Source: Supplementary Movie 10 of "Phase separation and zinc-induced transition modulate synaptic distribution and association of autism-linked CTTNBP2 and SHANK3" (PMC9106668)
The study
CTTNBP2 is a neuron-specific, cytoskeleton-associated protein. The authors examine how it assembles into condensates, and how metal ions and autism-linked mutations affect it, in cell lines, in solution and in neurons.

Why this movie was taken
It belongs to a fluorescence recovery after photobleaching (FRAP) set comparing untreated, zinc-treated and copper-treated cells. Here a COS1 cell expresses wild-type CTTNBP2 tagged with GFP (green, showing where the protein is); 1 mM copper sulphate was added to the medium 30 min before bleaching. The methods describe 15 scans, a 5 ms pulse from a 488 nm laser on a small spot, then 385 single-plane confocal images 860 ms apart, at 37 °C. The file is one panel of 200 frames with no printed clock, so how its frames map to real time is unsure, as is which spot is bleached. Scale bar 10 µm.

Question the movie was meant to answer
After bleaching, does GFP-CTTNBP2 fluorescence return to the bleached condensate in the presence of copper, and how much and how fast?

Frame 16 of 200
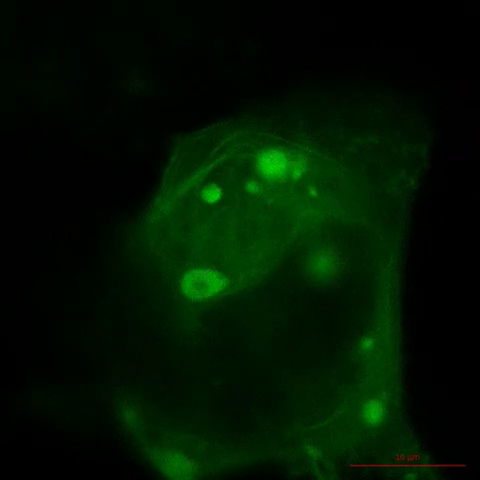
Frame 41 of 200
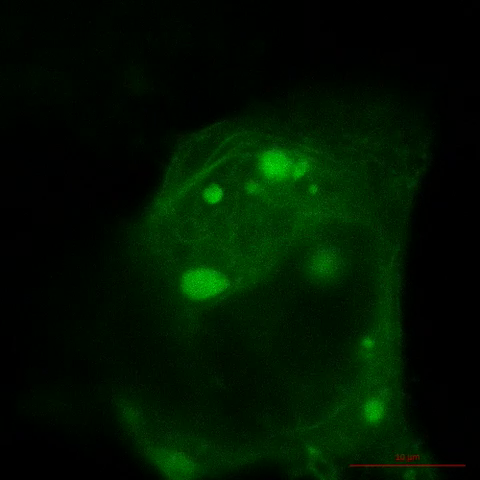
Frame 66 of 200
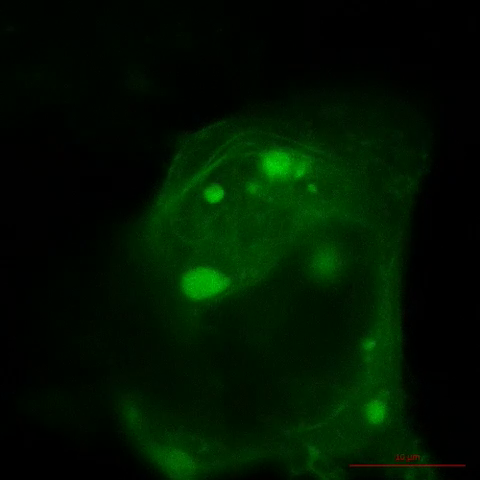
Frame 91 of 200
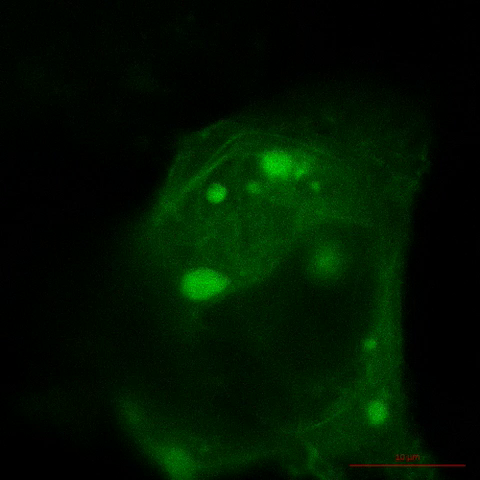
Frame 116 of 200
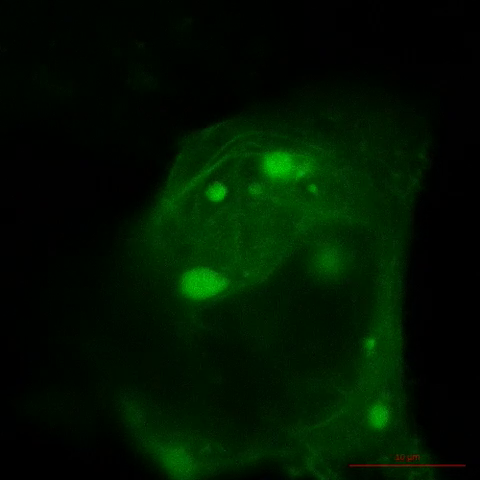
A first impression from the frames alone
The interior mixes fully but the condensate behaves as nearly closed to the cytoplasm. Seen: the core evens out with the rest by about frames 110–120. The whole condensate, after an early rise to about 80%, gains only about 4 points over the remaining ~150 s (if 0.86 s per frame) and ends ~16% down. Unbleached references lose only 1–4%. Known: net refilling needs molecules to cross the interface from the dilute pool, and in some condensates the interface or a small dilute pool limits this. Inference: CTTNBP2 may move within the droplet far more easily than it enters or leaves. The core's 'recovery' in copper would then measure internal mixing, not turnover. A standard spot-FRAP curve does not separate these, so it affects how any metal effect is read.

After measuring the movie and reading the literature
Droplet mixes inside but refills only slowly
After a laser darkened one spot in a droplet of the synaptic protein CTTNBP2, the spot evened out within about a minute and a half while the whole droplet stayed about 15% dimmer for over two minutes, so in this one cell the recovery of the spot mostly reflects mixing inside the droplet rather than exchange with the cell.

Two limits come first. The deciding test, full and spot bleaching of matched droplets, cannot be run on these files. The paper's one full bleach, Fig. S2d, points the other way: a nearly wholly bleached droplet in another cell visibly refills by 99 s and looks near its original brightness by 271 s (by eye). Also, only one of six movies, this one, supports slow exchange in detail.

In it, a laser darkened a spot within a droplet of CTTNBP2 in a copper-treated cell. Light can return by movement inside the droplet or by entry of fresh protein. The spot rose from 0.53 to 0.83 of its starting level; the whole droplet rose from 0.73 to about 0.82 quickly, then crept to 0.85, while unbleached references lost about 2%. Spot and whole ended within 1% at every core size tried, and unbleached droplets kept a steady ratio. As the droplet holds 3.8% of visible light, complete exchange should have restored it almost fully (inference).

A sphere model favours a nearly closed surface. Closed fits to 0.008 and fully open to 0.055, with internal diffusion near 0.0034 µm2/s. Refilling runs at 0.0003-0.0034 per second depending on reference, against 0.036 for evening-out. The model treats a tapered, off-centre-bleached droplet as a sphere.

The early rise is not safe evidence. With zinc the interior stays dark, yet the droplet still gains about 0.06. Bleach geometry or reversible GFP darkening could contribute; neither was tested.

All five other movies keep a deficit, so copper is not the cause. But evening-out is near complete in only one of them (M120I), partial in three untreated wild-type cells, and poor in the one zinc cell. Fading and drift spoil their refill rates, and none serves as a clean positive control for fast refilling.

Seen: the droplet evens out and stays dim. Inferred: slow net exchange in this droplet. Untested: whether an interface or a cytoplasmic pool held on fibres is limiting; the fit cannot tell them apart.

The source paper plots the spot curve and immobile fractions, shows this cell in Fig. S5a, and argues for rapid exchange. I found no whole-droplet curve for these movies. PMC9758202 established that internal mixing can outpace exchange and that classical FRAP hides it. What remains new is one CTTNBP2 example: an apparent 35% immobile fraction in a nearly uniform droplet. 'Slow over this recording' is safer than 'nearly closed'.

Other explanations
(1) Small total pool: under 5%; condensate is 3.8% of visible light. This does not test how much is free. (2) Slow or mostly bound dilute pool without interface barrier: about 40%, not excluded; the movie shows GFP on fibres and Fig. S4 says WT can associate with microtubules. (3) Immobile fraction inside the droplet: about 10% in Movie 10 (core/whole 0.99); clearly fits zinc Movie 9 (0.66), and 5-12% unmixed remainder in WT Movies 8, 11, 14. (4) Bleach geometry or reversible GFP dark state produces part of the EARLY rise: about 60%; whole rises 0.061 in zinc Movie 9 though its core gains only 0.042 and rim 0.067, against 0.089 in Movie 10. Photoswitching is documented for GFP but untested here. (5) Drift, focus, codec, fading: cannot make the Movie 10 plateau (references about 0.98, area stable) but set the wide range on its slow slope. (6) Laser damage slowing exchange: untested, about 10%.

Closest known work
Nearest: PMC9758202 (opened in passages): preferential internal mixing with slow exchange in several liquid-like condensates, and a warning that classical FRAP does not separate them. Same phenomenon and criticism; differs in half-bleach and proteins. PMC11424094 (opened in passages): dense, dilute and interface limits; uniform recovery as evidence of interface resistance. PMC13645380 (opened in passages): partial FRAP mainly measures mixing, full FRAP exchange. PMC4169462 (opened in passages): photoswitching artefacts. PMC9106668, source (opened in passages). PMC8580480 seen in search only. Left as new: only the CTTNBP2 instance, one condensate; two CTTNBP2 searches showed none.

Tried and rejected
Rim falling as the core rises, as proof of conserved mixing: rejected, the rim also falls in zinc Movie 9 (0.921 to 0.899) with a dark core. Reference A first merged with its neighbour; replaced by fixed-radius regions. Refill rates from Movies 8, 9, 11, 14 not used: sign or size depends on reference. M120I Movie 15 is not a clean positive control for refilling: corrected deficit falls 0.076 to 0.037 only because its reference fades about 7%; uncorrected it is flat at 0.118. So no movie opened shows the method detecting fast refill. A tight Movie 10 rate of 0.0017/s was withdrawn in favour of 0.0003-0.0034/s. Fig. S2d was viewed, not measured.

